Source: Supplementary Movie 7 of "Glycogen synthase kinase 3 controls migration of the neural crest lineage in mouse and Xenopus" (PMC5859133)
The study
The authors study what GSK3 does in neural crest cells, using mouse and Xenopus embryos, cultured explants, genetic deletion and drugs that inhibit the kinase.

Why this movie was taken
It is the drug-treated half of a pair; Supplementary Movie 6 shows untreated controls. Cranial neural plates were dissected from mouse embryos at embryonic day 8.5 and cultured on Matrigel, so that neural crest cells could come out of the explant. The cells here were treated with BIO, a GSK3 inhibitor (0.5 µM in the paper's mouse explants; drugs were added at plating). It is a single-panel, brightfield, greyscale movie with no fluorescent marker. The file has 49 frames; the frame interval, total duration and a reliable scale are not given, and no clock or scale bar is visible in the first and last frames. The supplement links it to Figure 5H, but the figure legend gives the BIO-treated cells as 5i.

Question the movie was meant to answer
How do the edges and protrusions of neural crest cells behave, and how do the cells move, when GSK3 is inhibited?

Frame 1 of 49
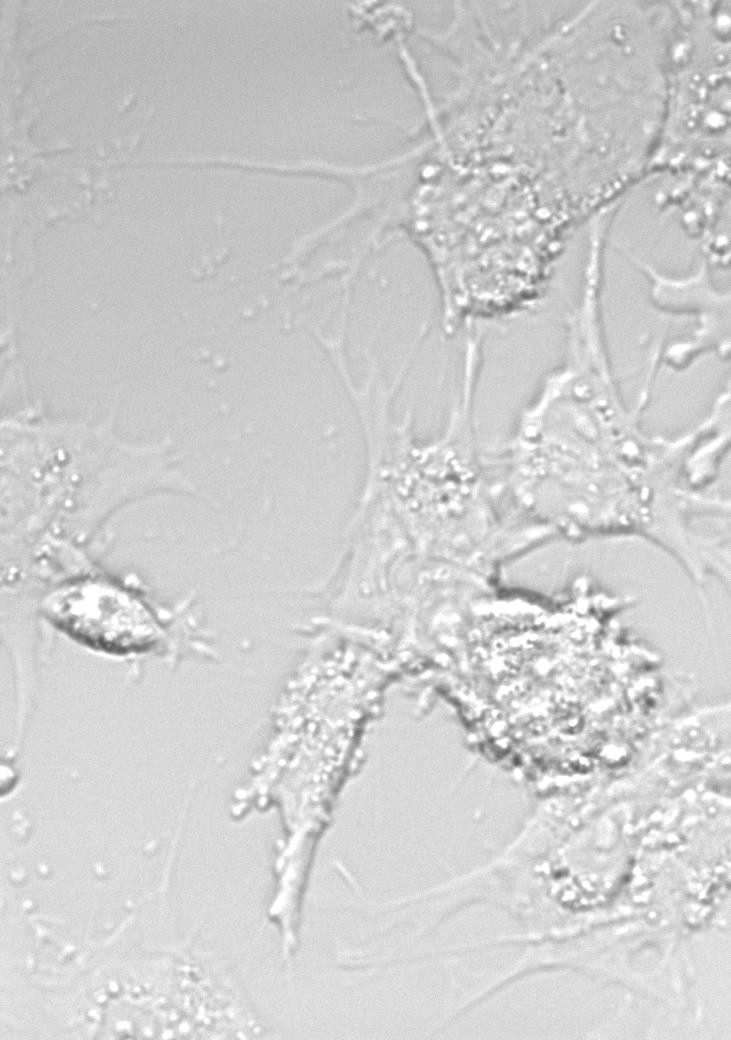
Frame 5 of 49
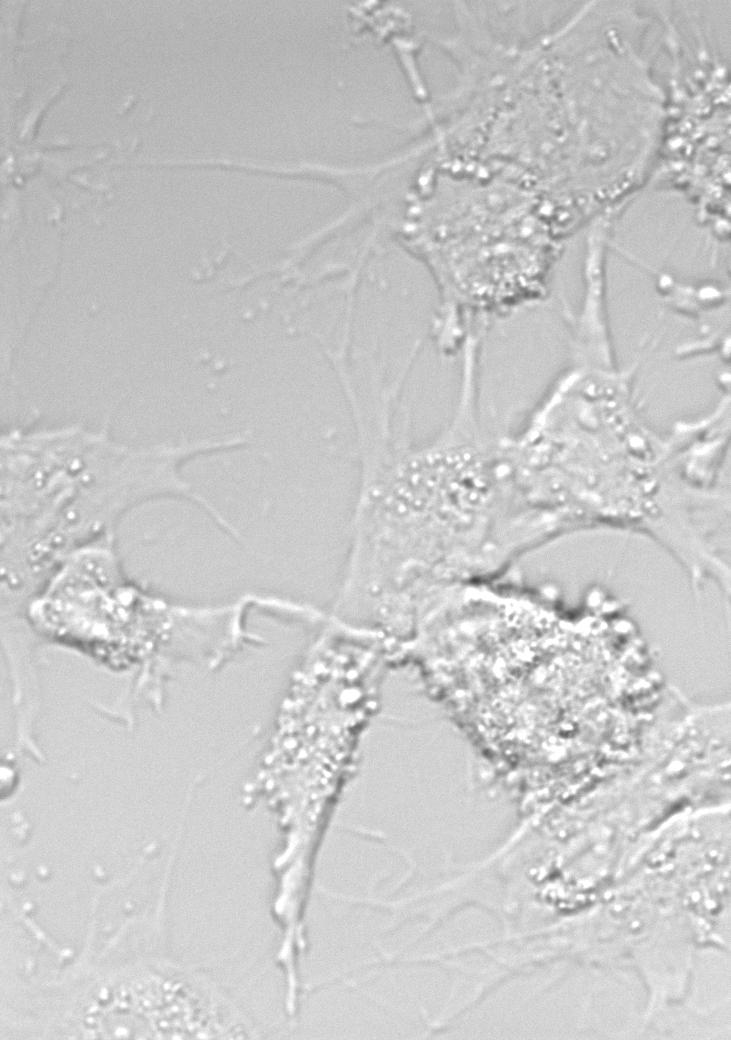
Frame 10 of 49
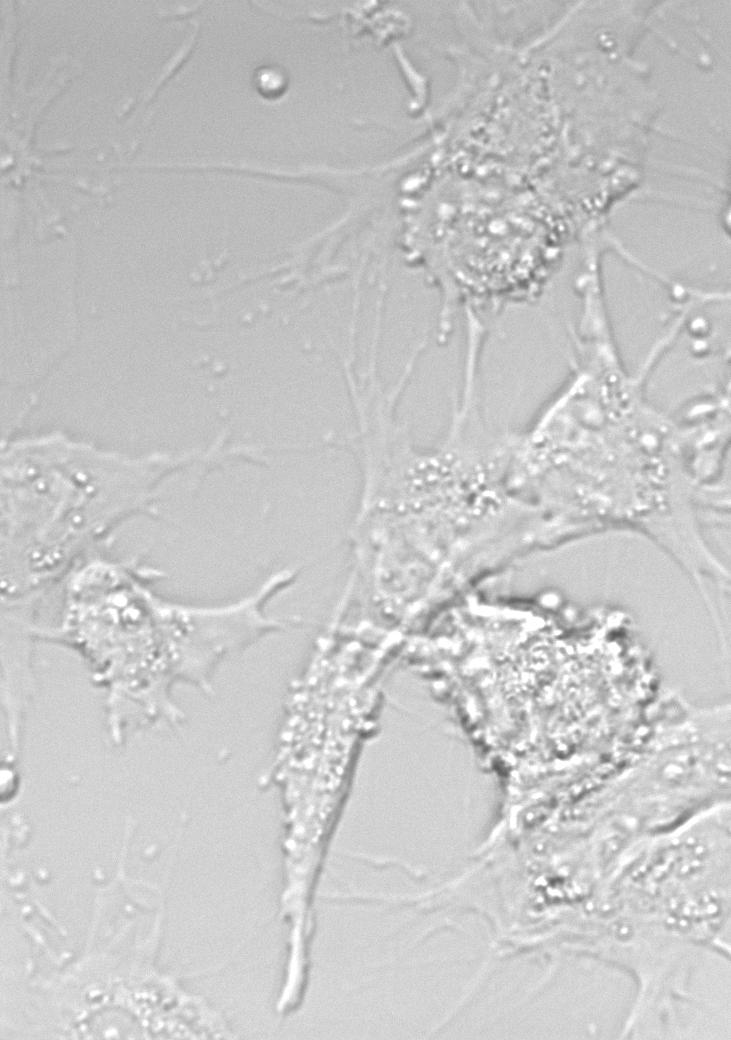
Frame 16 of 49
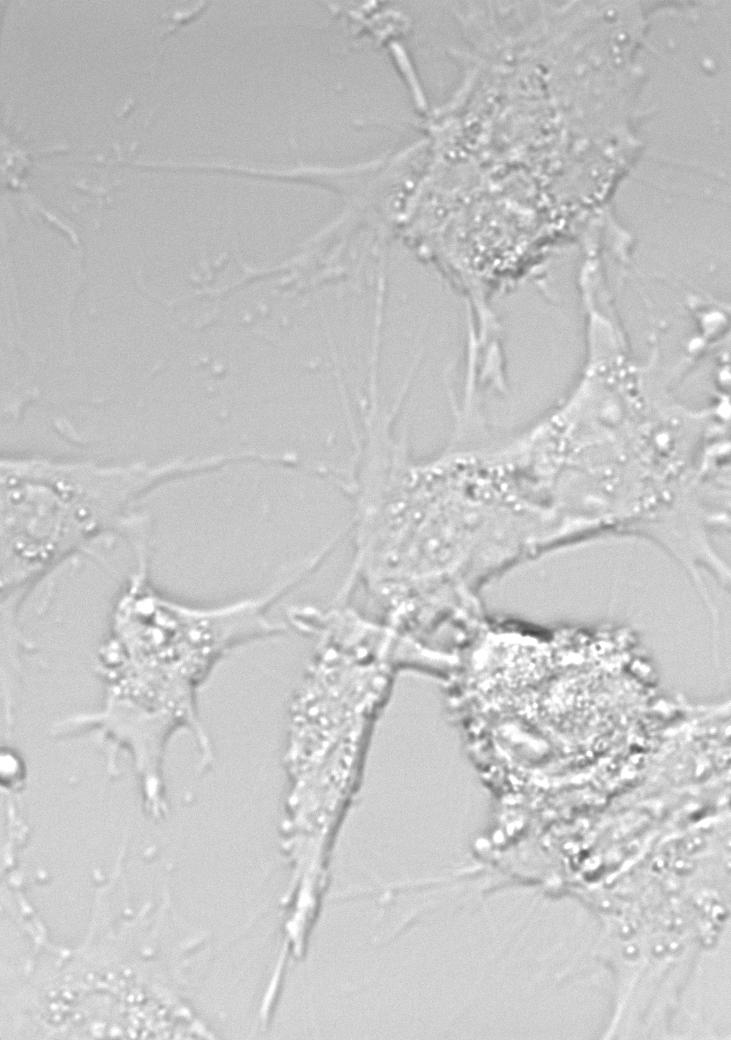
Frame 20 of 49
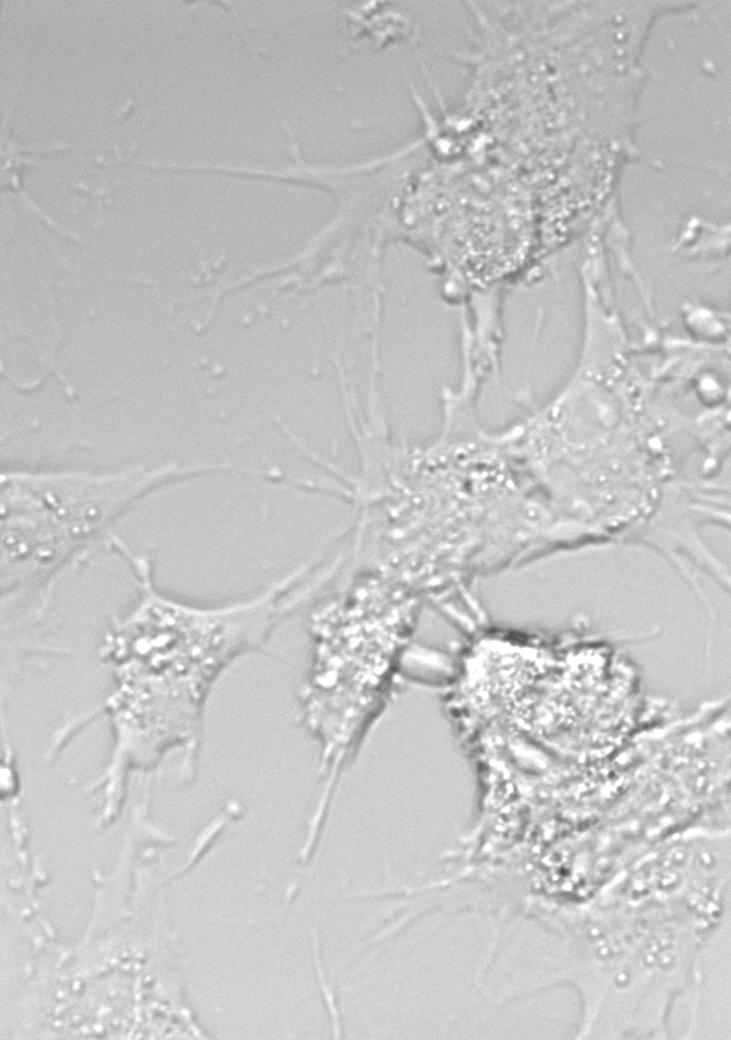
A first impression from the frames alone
A refractile body leaves its resting place and travels steadily to the lower-left cell. The notes do not mention this. Seen: a round refractile body sits half in view at the left margin through about frame 22. It then enters the field, sometimes teardrop-shaped with a fine tail (about 24-29). It moves the same way through frames 31-39, slows near the lower-left cell, and looks less round and more irregular by about 40-46. Freely floating particles elsewhere appear for only a few frames, so this steady, one-way approach suggests it is attached. Inference: it could be the bulb of a process the lower-left cell is reeling in, or a shed bleb or dead-cell fragment being pulled along a filopodium for engulfment. Crest cells have been reported to clear dead-cell debris in other systems. If this is uptake, GSK3-inhibited cells that travel little would still be capturing cargo.

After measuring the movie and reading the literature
One particle is drawn onto a crest cell
In one event in one movie of neural crest cells with GSK3 blocked, a bright round body stayed put until thin strands appeared between it and a neighbouring cell, and then moved along that line onto the cell; whether the cell pulled it or swallowed it is untested.

What cannot be tested comes first. The movie has no membrane, death or pH marker, no frame interval and no scale, so it cannot show which cell owns the strands, what the body is, what moves it, or whether it is swallowed. This is one event in one movie of a mouse neural crest culture treated with a GSK3 inhibitor.

The event itself is real. A bright round body, half cut off by the left margin, stays near one place for about twenty frames. It then travels 242 px, almost straight, to the lower-left cell by frame 49. Drift is only about 10-12 px. Beads on the substrate stay put while the body passes, and granules in the receiving cell shift by at most 7 px per three frames while the body moves 12-45 px. Neither flow nor withdrawal of the whole cell carries it.

Thin beaded strands appear in the gap before departure: the change signal there rises from about 0.8 to 4-6 by frames 15-20, while bare ground alongside stays near 1. The body then becomes a teardrop with its tail toward the cell, and a trailing strand separates at about frames 32-34. It continues over the thin cell margin and looks lobed from frame 42, but is still bright at the end.

Several results count against a simple tow. After the first strands appear, the body moves about 16 px away from the cell before returning, although border cropping blurs this. The strand signal near the cell rises and falls, and one background strip was not quiet. A process from the upper-left cell ends at the body early on. A second round body on a nearby process goes down and back and is not delivered: 1 of 2. Speed varies, so only the direction is steady.

I favour capture and drawing-in by the lower cell, at about 0.55; a handover from the upper cell or the cell's own bulb remain open. Engulfment is not shown.

No tow was seen in 3 other movies, including the control, but these are weak negatives, so nothing links the event to GSK3. The paper passages, Figs 3 and 5, Supplementary Figs 3 and 5 and the legends read do not mention it. One-way transport of particles along filopodia and retraction fibres is already known, with mechanism, from PMC2518865. What is left is a larger body in another cell type. The next step is to count captures in control and BIO explants with membrane, annexin V and pH labels.

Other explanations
(1) Bulb or varicosity of the lower cell's own process, reeled in with it. For: tail and strand continuity. Against: body present from frame 1, before gap strands are measured, and then at the foot of a process from the upper-left cell; but frame cropping could hide an older link. About 0.17. (2) Bulb or bleb of the upper-left cell, or a body on a bridge between two cells, handed over. For: upper process meets it in frames 1-15; upstream strand lasts to about 32; the move away in frames 10-16 fits a pull from above; other bodies run both ways on a bridge here. Against: 29 frames of one-way travel past the release of the upstream strand. About 0.22. (3) Drift, flow or settling: 10-12 px of drift against 242 px, static beads on the same path. Below 0.02. (4) Small cell or fragment moving by itself: no protrusions seen. About 0.04.

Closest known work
Nearest opened: PMC2518865 (passages). Virus particles on filopodia and retraction fibres of HeLa and HaCaT cells are confined or diffuse, then move one way to the cell body at about 2 um/min, matching actin retrograde flow; it cites coated beads doing the same. Same: rest, then directed travel along a thin process. Different: 55 nm particles; mechanism and entry tested there, neither tested here. Left as new: only that one much larger body does something similar in a mouse cranial crest culture with BIO. PMC10615368 (passages): GSK3 inhibition linked to membrane trafficking and macropinocytosis, fluid not particles. PMC7136076 (passages): crest culture protocol; no hit on debris or phagocytosis in what was returned. PMC5712531 (opened by keyword, only abstract returned): fibroblasts, endothelial and epithelial cells as non-professional phagocytes. Abstract openings only: PMC6032007 (filopodia in target capture), PMC8085119 (blastocyst cells clear apoptotic neighbours). Crest cells clearing debris in zebrafish is a recalled lead not returned by my searches.

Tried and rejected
Stage drift or flow and withdrawal of the whole cell as carriers: rejected. My first report said parallel kymographs show no matching flow and that the body never went backwards; corrected: cell contents do shift up and back in those kymographs, though more slowly than the body, and the body has small x reversals and a 16 px move away before departure. Automatic tracker jumped between features; replaced by hand-seeded centroids, so the seeds guide the path. Upstream strand loss near frame 32 is noisy. One background strip rose with a neighbour's processes and does not serve as background. Checks failed on an import. Speed in um/min not computed.

